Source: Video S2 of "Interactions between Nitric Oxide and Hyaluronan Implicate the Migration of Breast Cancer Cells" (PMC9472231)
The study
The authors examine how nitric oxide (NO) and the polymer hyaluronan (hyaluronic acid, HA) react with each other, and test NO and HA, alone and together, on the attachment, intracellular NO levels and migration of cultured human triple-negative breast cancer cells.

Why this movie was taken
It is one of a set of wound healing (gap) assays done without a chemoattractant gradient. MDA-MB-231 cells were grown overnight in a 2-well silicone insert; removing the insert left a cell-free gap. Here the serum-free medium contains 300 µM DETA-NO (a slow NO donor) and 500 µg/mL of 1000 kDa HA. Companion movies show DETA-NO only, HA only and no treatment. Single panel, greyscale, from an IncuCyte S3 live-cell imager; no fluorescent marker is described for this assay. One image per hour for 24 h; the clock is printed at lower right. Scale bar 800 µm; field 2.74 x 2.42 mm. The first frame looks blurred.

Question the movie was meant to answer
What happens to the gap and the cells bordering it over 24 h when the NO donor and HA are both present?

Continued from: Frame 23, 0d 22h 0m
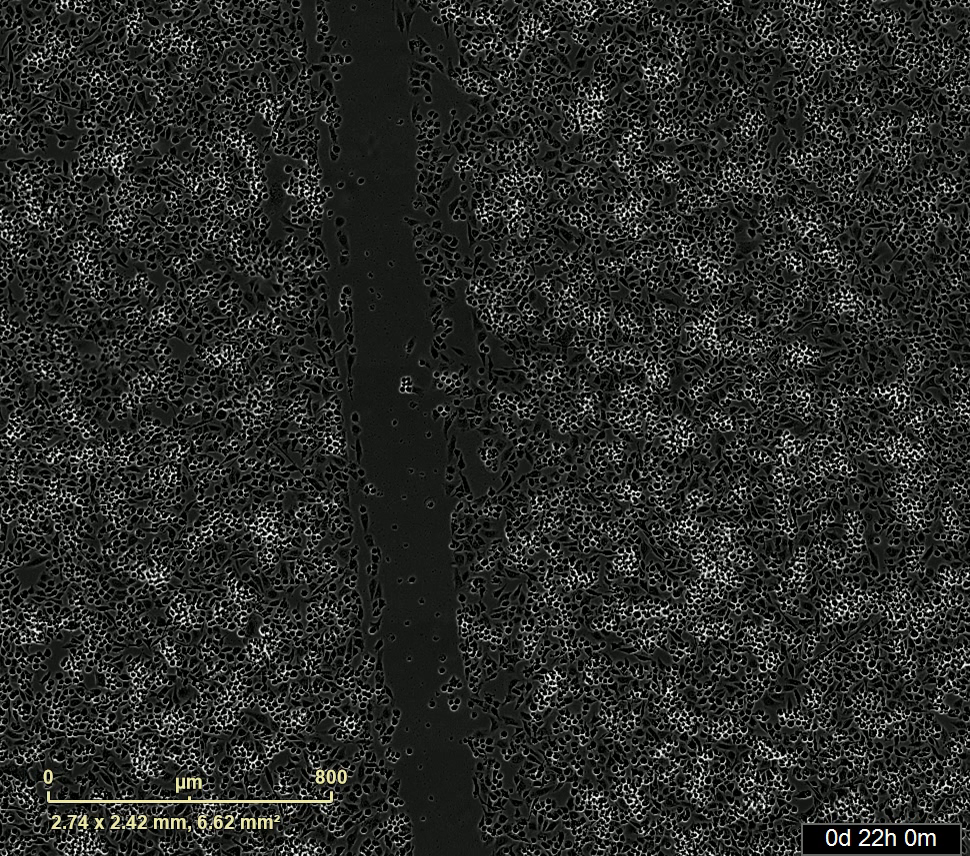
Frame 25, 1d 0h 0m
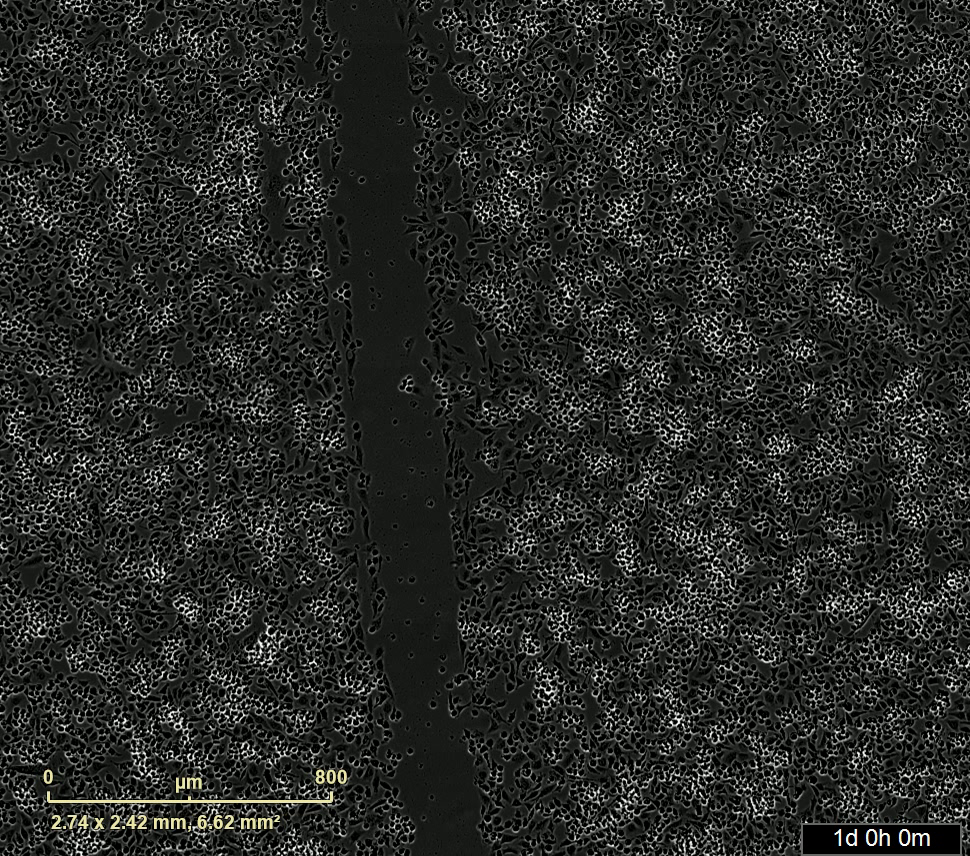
The cells finish the day still motile but without closing the gap: the corridor remains about 230 µm wide at mid-height and a little under 200 µm at the lower end, and the lined-up files and straight island borders still face each other. The upper island, fuller at 22 h, thins again as its cells gather into smaller groups, while slender cells fan outward from small clusters within it. Lower down, the rounded clump near mid-height disperses among elongated cells, and a loose group near the lower end forms a fuller link to its sheet. These reversals show that adhesion and shape change remain active.

In the sheet behind the files, one upper opening and the large one beside the border persist while a new one forms near mid-height, and bare area reaches about 3%. This is consistent with shifting traction, though cell loss remains possible.

Over 24 h, cell cover of the original gap rose from about 23% at 1 h to 44%, most of it before 16 h. The quarter beside the island margin filled most, from 35% to 77%, while the middle half stayed nearly three-quarters empty. Cells and islands settling beside the original margins did most of this, joined at the lower end by the sheet itself, whose border on the island side moved in by more than 100 µm. In the DETA-NO-only well, by contrast, cells push into the gap with ragged borders and nearly bridge it in places. This is one well per treatment, so it suggests, but cannot prove, that HA holds back NO-driven invasion.

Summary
MDA-MB-231 cells invade open space by coordinating actin protrusion, integrin grip and rear contraction; here they did this locally, with little directed advance. From 1 to 4 h, two confluent sheets bordered a gap of about 400 µm that held many stray cells, mostly nearer one margin. Between 6 and 7 h the field jumped and loose strays were displaced, as happened in all four wells, so plate handling probably washed them about; firmly spread strays stayed. From 10 to 16 h, spindle-shaped cells formed files along one border, and stray cells probably seeded islands along the other. Both stopped at nearly straight, parallel lines, leaving a corridor of about 230 µm that lasted to 24 h. Behind these lines islands filled and thinned, and at the lower end the sheet itself advanced to reach them. From about 19 h the sheets loosened: cells gathered into tight groups and left bare areas, some later refilled, while total bare area kept rising. The cells thus stayed adhesive and motile, but mostly reshuffled.

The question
With the NO donor and HA both present, the gap narrows but does not close: about 400 µm at 4 h becomes a corridor of about 230 µm, a little under 200 µm at the lower end, by 24 h. Cells cover about 23% of the original gap at 1 h and 44% at 24 h, most of the gain coming before 16 h and on the island side. Bordering cells elongate, align along the edge and rearrange, and both sheets open up late. The distorted first frame gives no precise baseline. Compared with the companion wells, the loss of cell-free area from 1 h to the end (about 18%) resembles no treatment (about 20%, much of it strays that arrived at 7 h) and falls short of HA only (about 38%) and especially DETA-NO only (about 57% by 23 h). HA therefore appears to blunt the NO-driven invasion, but this is one well per treatment, and the movies cannot say whether HA scavenging of NO, altered adhesion or viscosity is responsible.

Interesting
First, cells on both sides halt at straight, parallel lines, and few become established in the corridor, where many small specks stay fixed. The HA-only well develops similar straight borders and one untreated border is straight from the start, whereas borders with DETA-NO only stay ragged as cells cross. The insert may have left a footprint that resists spreading, but HA or weak outward drive could contribute. I am fairly sure of the pattern and unsure of the cause. Staining matrix residues, coating the exposed gap afterwards and adding NO late to a stalled border would test it.

Second, islands form mainly on the side that had more stray cells at 4 h. Strays may seed gap filling, inflating apparent migration, and the disturbance at 7 h redistributed them in every well. The association is clear but their ancestry is not; nuclear labels, faster imaging and washing strays away would separate seeding, arrival and division.

Third, the sheets form clusters in all four wells, so clustering needs neither NO nor HA; serum withdrawal or crowding may suffice. Openings, however, are larger here: about 3% and 1.6% of the two sheets by 24 h, against about 1% or less in the companions. At least one is partly spanned by what is probably a single, very thinly spread cell. Contractility, weakened substrate adhesion or cell loss could cause the openings. Replicate wells, viability dyes, traction force microscopy and myosin or CD44 blockade would help.

